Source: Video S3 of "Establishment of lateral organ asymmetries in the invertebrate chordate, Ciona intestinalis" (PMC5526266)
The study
The authors examine how the heart and endodermal organs of Ciona are positioned along the left/right axis, using drug treatments, chorion removal, fixed staining and live imaging.

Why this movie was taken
To record heart progenitor position and cell shape in a living embryo; no drug treatment is mentioned. The Mesp>GPI:GFP transgene (green) labels the membranes of heart progenitors; the Mesp lineage also includes atrial siphon muscle precursors and anterior tail muscle cells. The grey image of the embryo appears to be transmitted light. Single panel, ventral confocal projections; the related figure has anterior to the left. The paper gives Stages 24-27 for this imaging. The printed clock runs from 0 to 6 h over 121 frames (about 3 min apart if evenly spaced). Scale bar 30 µm. The orange-to-white bar is not explained.

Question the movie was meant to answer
How do the position, shape and membrane outlines of the labelled cells behave over time, and do the cells show signs of active migration?

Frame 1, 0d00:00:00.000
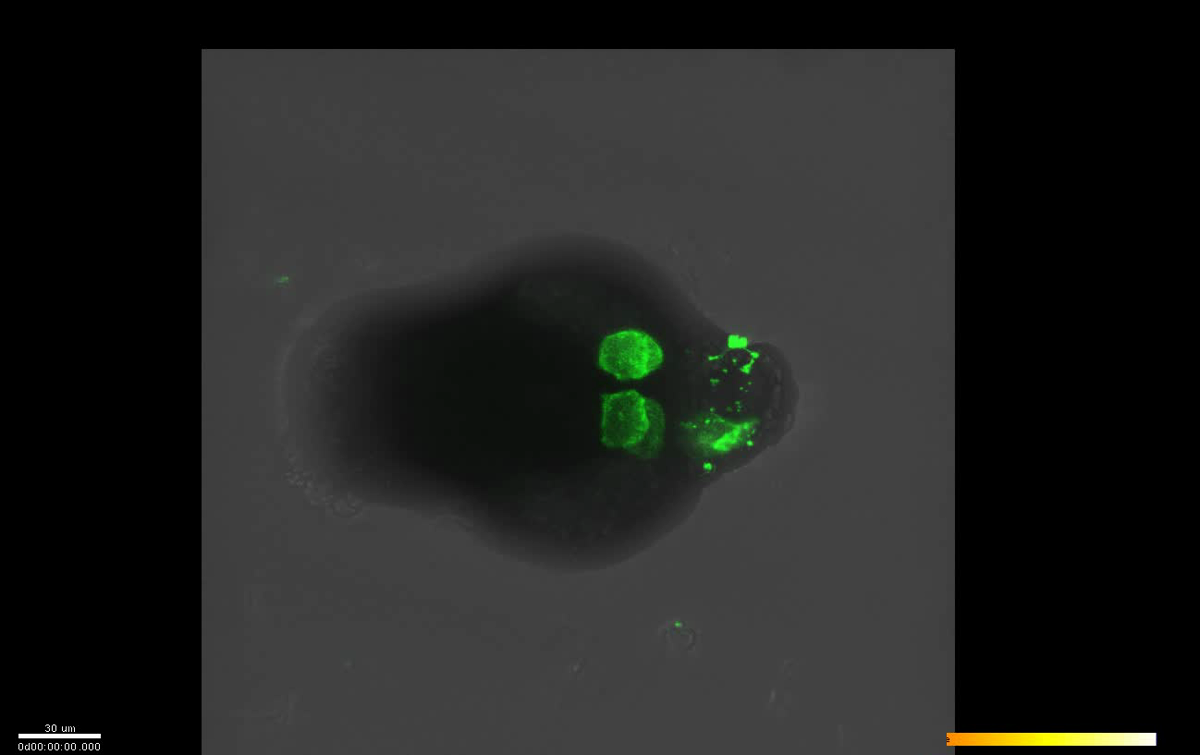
The heart progenitors of this *Ciona* embryo have apparently already reached the ventral trunk and now sit as two compact groups flanking the midline. In other studies, paired founder cells in the tail each divide into an anterior tail muscle cell, which stays behind, and a trunk ventral cell, which migrates forward between epidermis and endoderm. The trunk ventral cells then divide unequally, with small medial daughters forming the heart and lateral daughters going on to make atrial siphon muscle and further heart cells.

Mesp>GPI:GFP coats the membranes of this whole lineage. Each group is roughly 20 µm across, and only a few microns of unlabelled tissue separate them. On the presumed right side (if the view is not mirrored), two overlapping outlines suggest at least two cells; the left group looks like a single rounded profile, although the projection could hide a boundary. The patchy, punctate signal at the tail base probably marks anterior tail muscle, perhaps uneven because of mosaic transgene inheritance.

The outlines are smooth to polygonal, with no clear leading protrusion, so the cells look settled, but one frame cannot exclude migration. The film tests whether they crawl actively, divide or rearrange, or are carried passively as the trunk changes shape, and whether the two sides stay symmetric.

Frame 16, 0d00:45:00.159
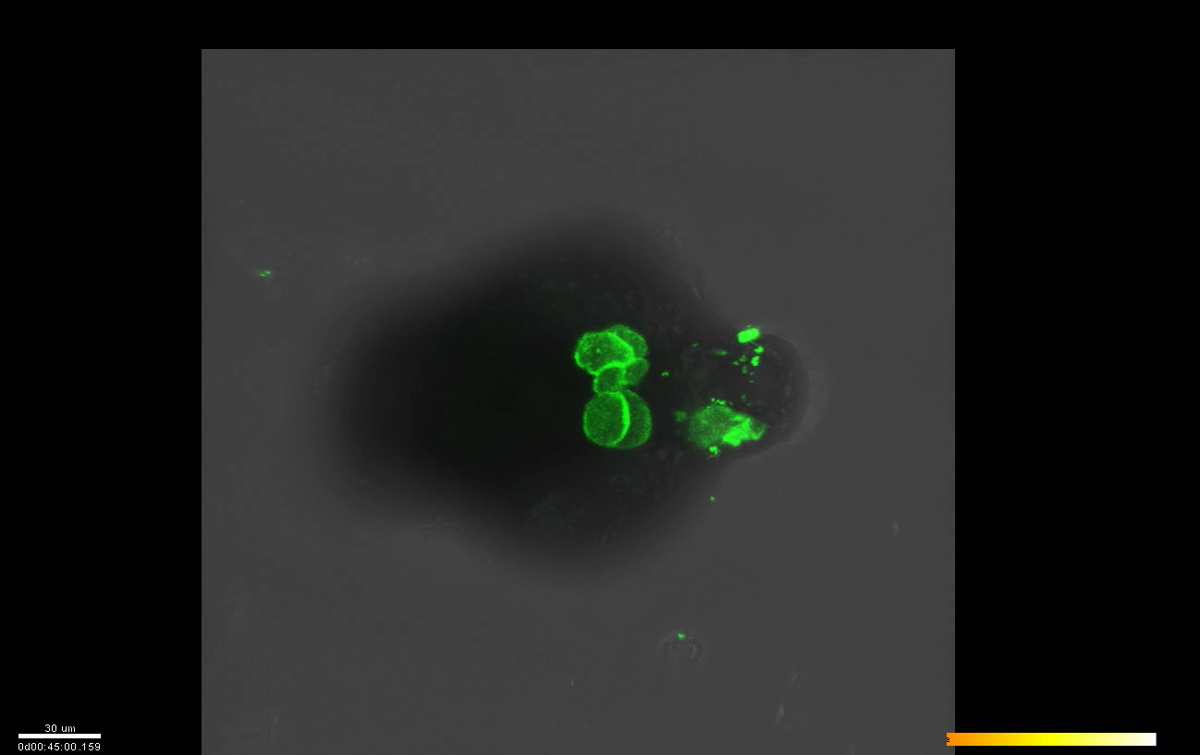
The left heart progenitors are dividing unequally and budding small daughters toward the midline, while the right pair has not yet divided. The left group resolves into two overlapping cells by about 6 min, correcting the earlier impression of one. A small cell lies on its medial side by 21 min, and a second appears behind it by 39 min. Two large cells remain lateral, so both left cells have divided, anterior first.

This matches the known trunk ventral cell division, in which small medial daughters become first heart precursors and large lateral ones keep siphon muscle potential (PMC5809146). The first small cell now bridges the midline to the right group, so contact came from division more than crawling.

The groups also move headward. The undivided right pair advances roughly 5-7 µm, mostly in the first half hour, while the front of the trunk stays in place. In other studies, these cells migrate forward until they stop beside the midline and divide (PMC6320373), so this could be the tail end of that migration. No clear leading protrusion shows, however, and a slight tilt of the embryo could produce the same shift. The right cells look rounder, perhaps nearing mitosis.

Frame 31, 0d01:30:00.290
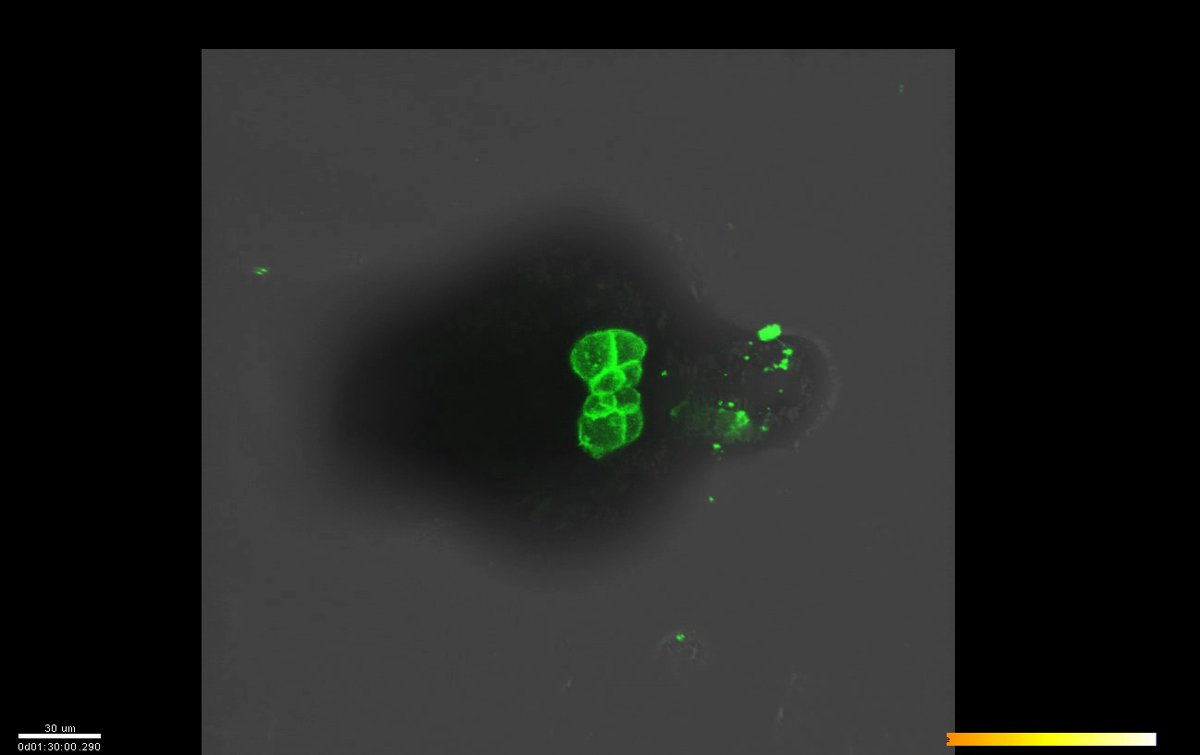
The right progenitors have now completed the unequal division that the left pair made earlier, so the heart field is nearly mirror-symmetric: four large lateral cells, with four small medial daughters between them. The anterior right cell buds its small daughter by about 54 min, and the posterior cell's daughter is distinct by 66 min. This supports the earlier suggestion that right-side rounding preceded mitosis. Both sides follow the same anterior-first order, with the right lagging by roughly half an hour; one embryo cannot show whether that lag is a consistent left/right difference.

After division, the cells flatten against one another and the boundary between the left lateral cells straightens, probably as adhesion and cortical tension pack them together. Small irregular bumps appear on the right lateral edge from about 66 min, possibly blebs or early protrusions, but the cluster hardly moves. The tail base shifts several microns away, so the widening gap probably reflects tail movement or growth rather than heart-cell crawling.

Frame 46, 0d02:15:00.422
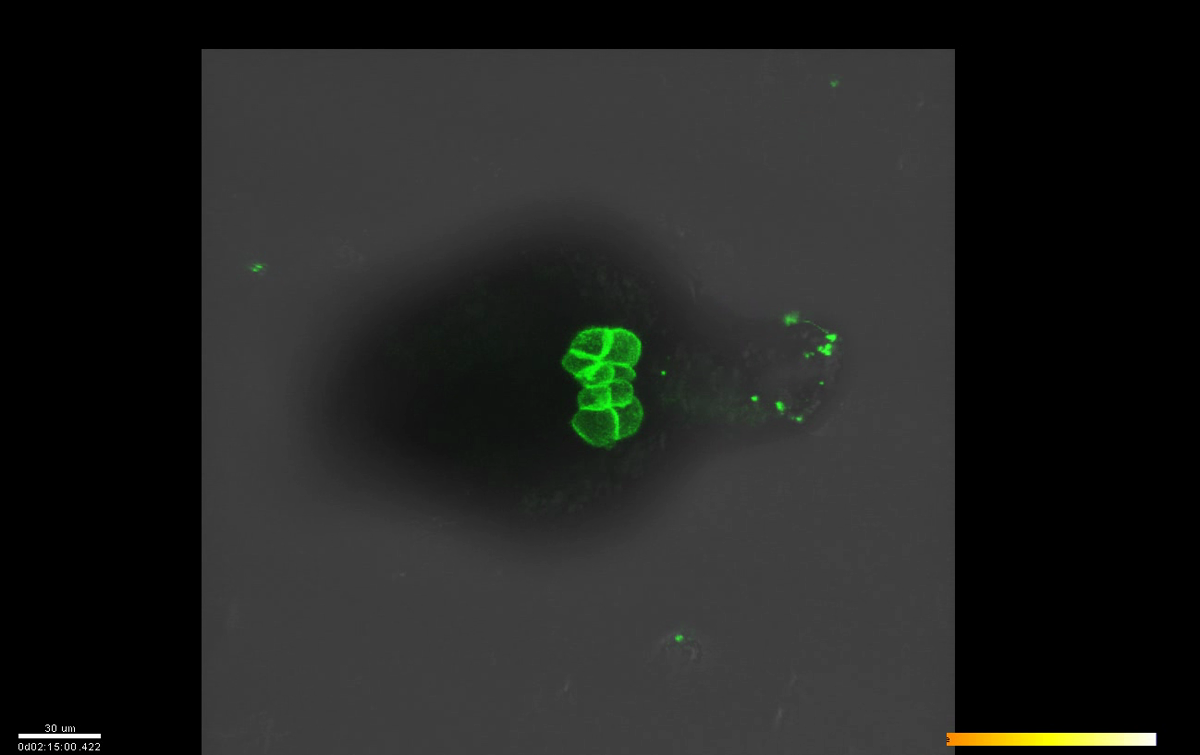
The anterior left lateral cell has entered a second round of division, so the left side again leads the right. This cell rounds up by 1:45, and by 1:54 it has split into a round lateral cell and a smaller daughter wedged anteromedially, beside the first heart precursors. By 2:15 both have flattened against their neighbours. In other studies, this division separates a second heart precursor from an atrial siphon muscle founder; the new cell's position fits the heart fate, though GPI:GFP marks lineage and cannot show it. About an hour and a half separates the two divisions, so the anterior right cell may follow soon.

The right lateral edge draws into a small point around 1:36 and again near 2:06, then smooths. Such brief protrusions suggest an active cortex without directed crawling; the group's slight forward shift follows the trunk. The tail-muscle signal fades, perhaps because the tail is leaving the imaged volume.

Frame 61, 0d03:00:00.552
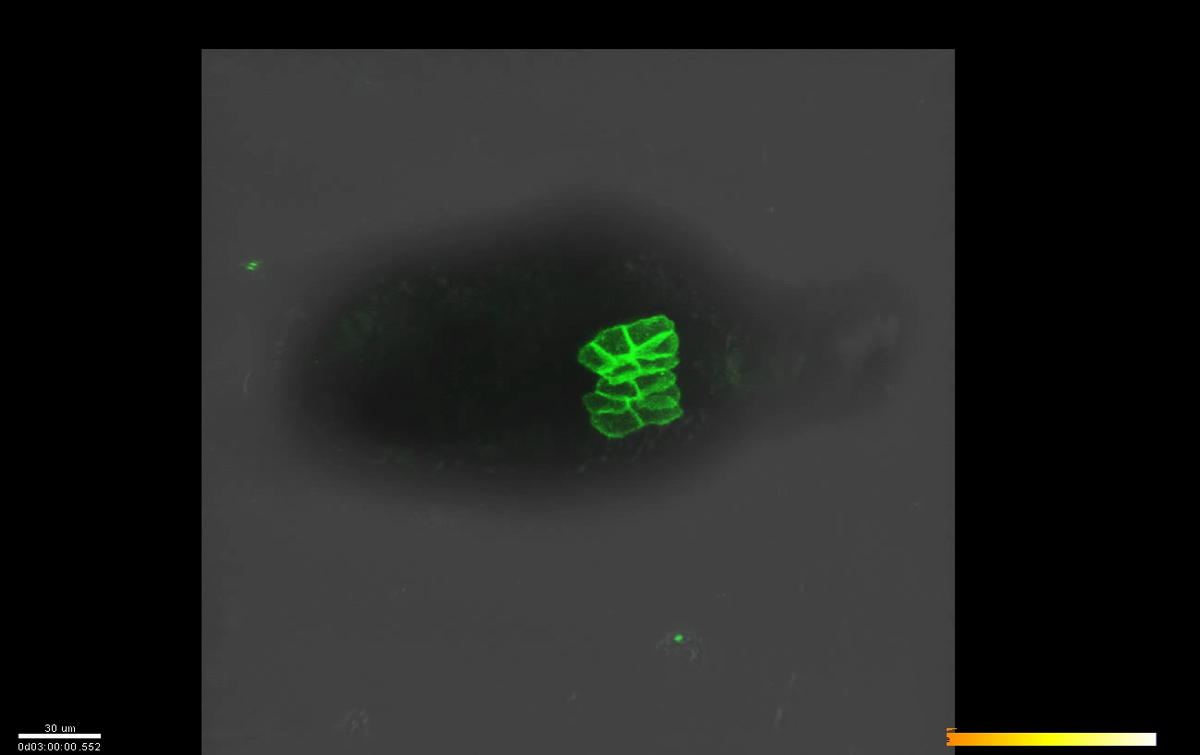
The remaining three lateral cells complete their second division, bringing the heart field to about twelve cells, roughly six per side. The posterior left cell is splitting by 2:24. The anterior right cell, round at 2:24, divides by 2:27, as predicted, and the posterior right cell rounds at 2:36 and has divided by 2:42. Anterior still precedes posterior, and the right still lags by about 20-35 minutes, so the early offset persists, perhaps because each side inherits its own cell-cycle timing. Position suggests second heart precursors between first precursors medially and siphon muscle founders laterally; this still rests on other work.

Once division ends, rounded cells flatten into tight rows with straight shared boundaries. The cluster lengthens from about 30 to 38 µm along the body axis at nearly constant width, as the trunk also becomes longer and slimmer, so tissue stretching may contribute. Anterior cells taper into points, but the cluster does not advance, which argues against collective crawling.

The cluster's centre also moves off the midline of the trunk outline, from about 2 µm to the right at 2:15 to about 7-9 µm at 3:00. That may be a real left/right displacement, but a small roll of the slimming trunk would look the same. Tail puncta vanish as the tail shifts, supporting loss from the imaged volume.

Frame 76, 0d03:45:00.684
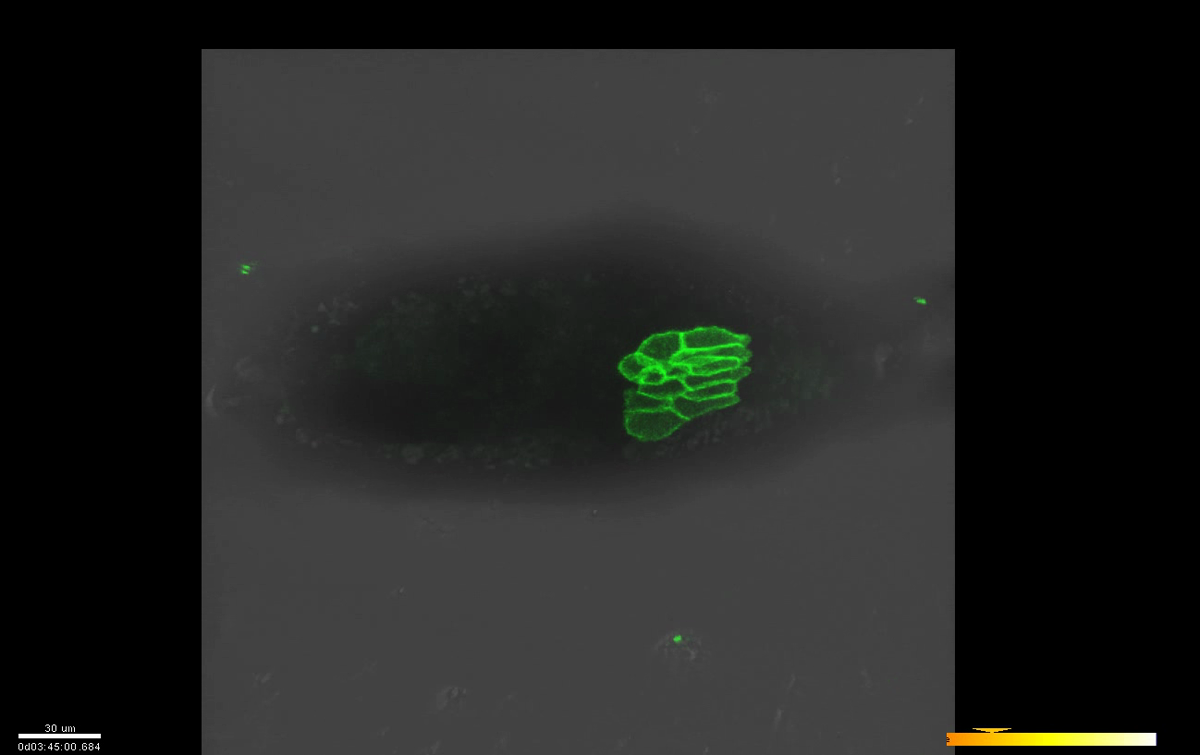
The heart field is now being drawn out along the body axis, mostly at its tailward end. It lengthens from about 38 to 48 µm while its width narrows only slightly, and the trunk elongates toward the tail. The posterior cells turn into long, parallel strips with staggered, finger-like tips, while the anterior cells stay compact. They keep their order with no obvious intercalation, so cell shape change explains most of the extension.

The group lies farther from the front of the trunk but keeps roughly its proportional place, which favours stretching by adhering, growing tissue over crawling. Still, the tips could be active protrusions gripping epidermis or endoderm; membrane GFP cannot separate pulling from being pulled.

A medial cell also divides. The left anteromedial cell, by position a first heart precursor, is round at 3:27-3:30, constricts at 3:33 and is two small cells by 3:36. The heart side of the lineage therefore starts a new round while the lateral cells do not, and once more the left anterior cell goes first. The anterior right lateral cell bulges outward with small, changing points along its margin; a siphon muscle founder could later leave from there, but it has not detached.

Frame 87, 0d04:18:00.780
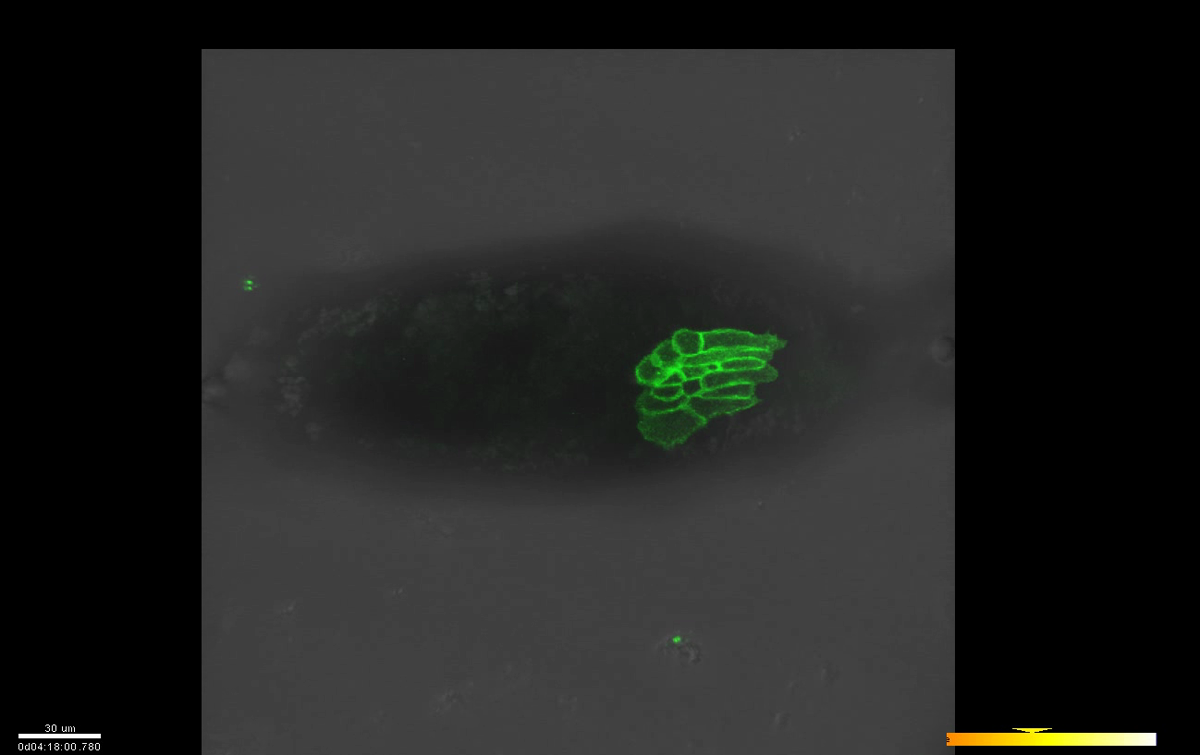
The first heart precursors are dividing in turn, and the anterior left lateral cell then enters a third division, again ahead of its right counterpart. Behind the pair already split at 3:36, a new cross wall divides the left posterior medial cell by 3:54. The right anteromedial cell rounds at 3:57 and is two small cells by 4:03, about half an hour after its left counterpart, so the left lead extends to the medial cells. Crowding and overlap still prevent a total count.

The anterior left lateral cell is rounded by 4:12, and by 4:18 a compact round cell about 11 µm across sits beside a new, smaller anteromedial profile, which fits a recent split.

The cluster lengthens to about 55 µm, with its rear tips advancing tailward roughly twice as far as its front edge. A midline strip leads at first, then the left posterior cell draws out a frayed, pointed tip. This makes active protrusion more plausible than before, although trunk stretching could still supply much of the movement. The anterior right lateral cell stays broad, with an irregular outer margin, and remains attached.

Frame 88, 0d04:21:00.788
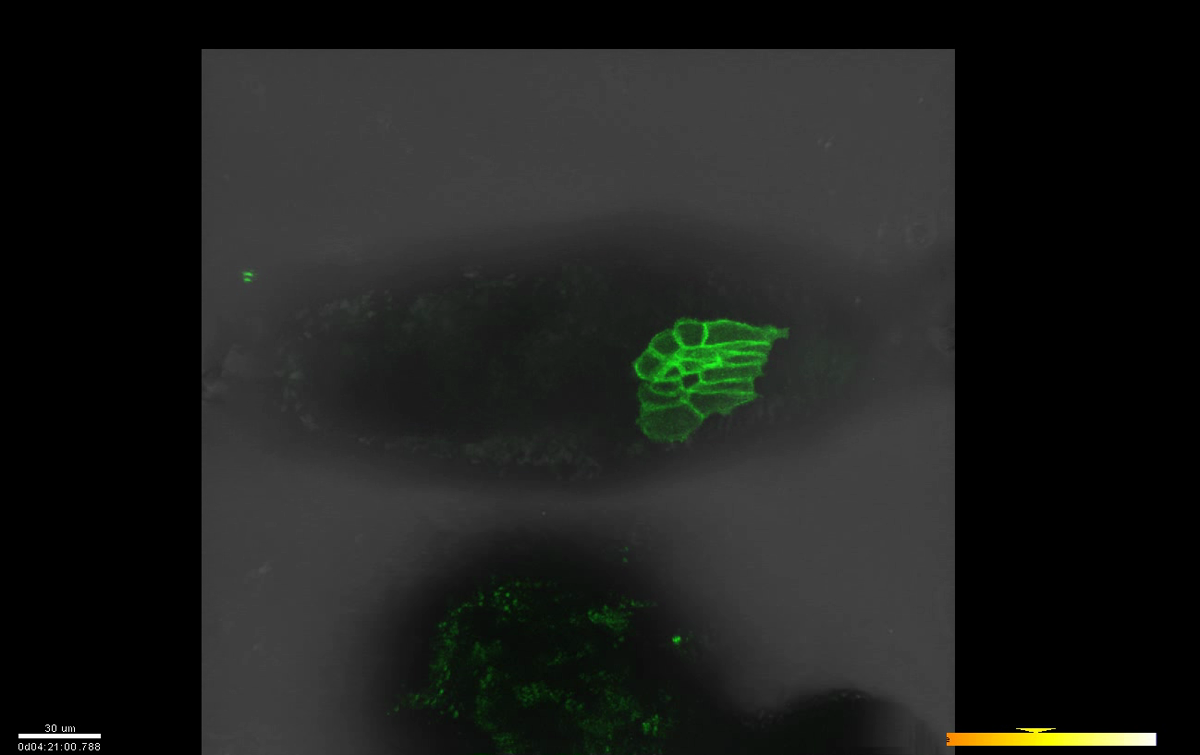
The heart cells themselves change little in these three minutes; the main event is that a second *Ciona* embryo or larva abruptly arrives beside this one. Tail muscle becomes active around these stages, so twitching or swimming probably carried it in. Its scattered puncta lack the heart lineage's membrane outlines and could be autofluorescence or mosaic reporter.

The imaged embryo shifts sideways by roughly 2-4 µm while nearby debris stays put, and surface texture appears along the flank facing the neighbour. It was therefore probably nudged or rolled, so small changes within the cluster need caution. The rounded midline tip seen at the rear, for example, no longer stands out; it may have retracted or simply turned out of view.

The round anterior left cell now shares a clear wall with its anteromedial neighbour, as expected when daughters re-adhere after division, supporting the suspected third division. The left posterior cell keeps its thin tailward point despite the roll, so that protrusion is probably real, while the right anterior lateral cell remains undivided and attached.

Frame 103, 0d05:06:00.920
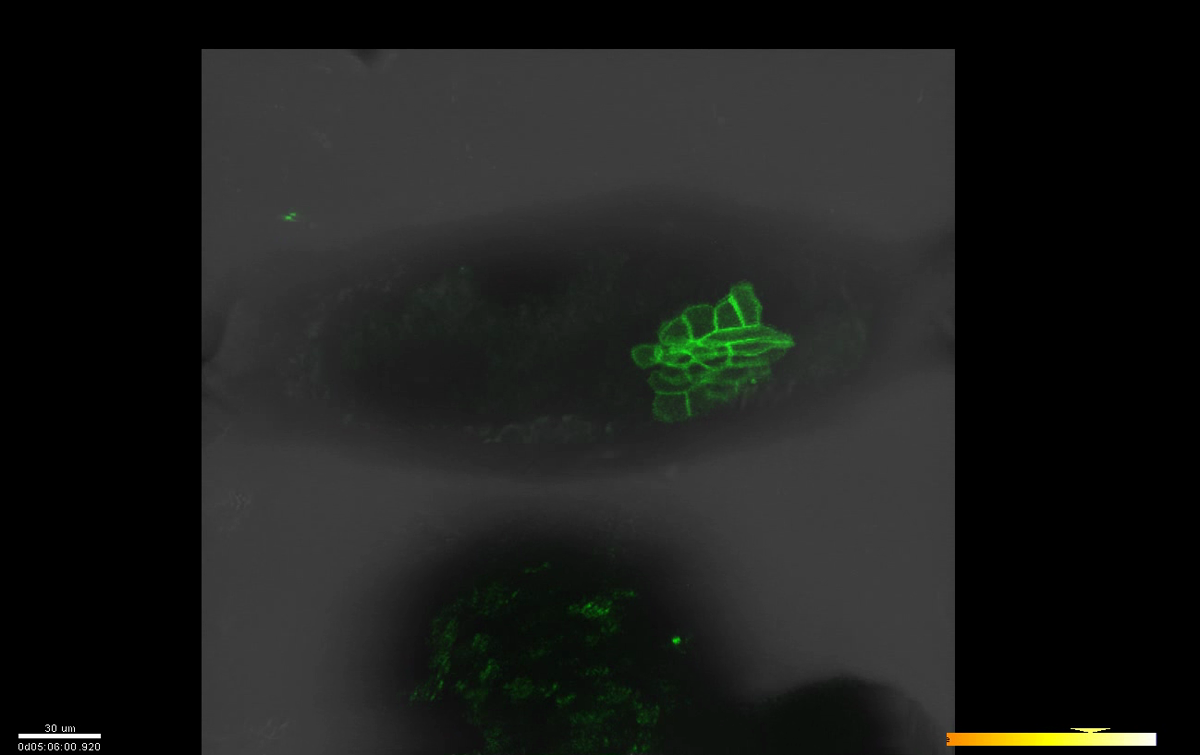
The lateral, siphon muscle side of the lineage is finishing its third divisions, and the left anterior second heart precursor divides too. The left posterior lateral cell gives up its thin tailward point and broadens by 4:36, is a smooth ball at 4:42 and has split by 4:45. Its outer daughter then elongates sideways into a blunt finger, which by 5:06 projects about 7 µm beyond the front of the lateral row, joined to its sister by a bright shared wall. In other studies, siphon muscle precursors leave the heart cells by migrating away; this may be the start, but the cell has not detached. Losing the tailward point before mitosis suggests that point was an actively maintained protrusion.

The anterior right lateral cell divides by 4:54, about 36 minutes after its left counterpart, so the left lead persists. A faint wall in the posterior right lateral cell by 5:06 suggests it follows. Medially, the right posterior first heart precursor swells at 4:24-4:30 and has probably divided by 4:36.

The frontmost left cell, by position a second heart precursor, is round by 4:39. By 4:42 one daughter, about 9 µm across, sits ahead of the cluster while the other stays behind it. The forward cell was therefore placed there by division, not by crawling. Medial strips keep their tapered rear tips. The right side dims, probably through tilt or depth, so side-to-side differences in shape remain uncertain.

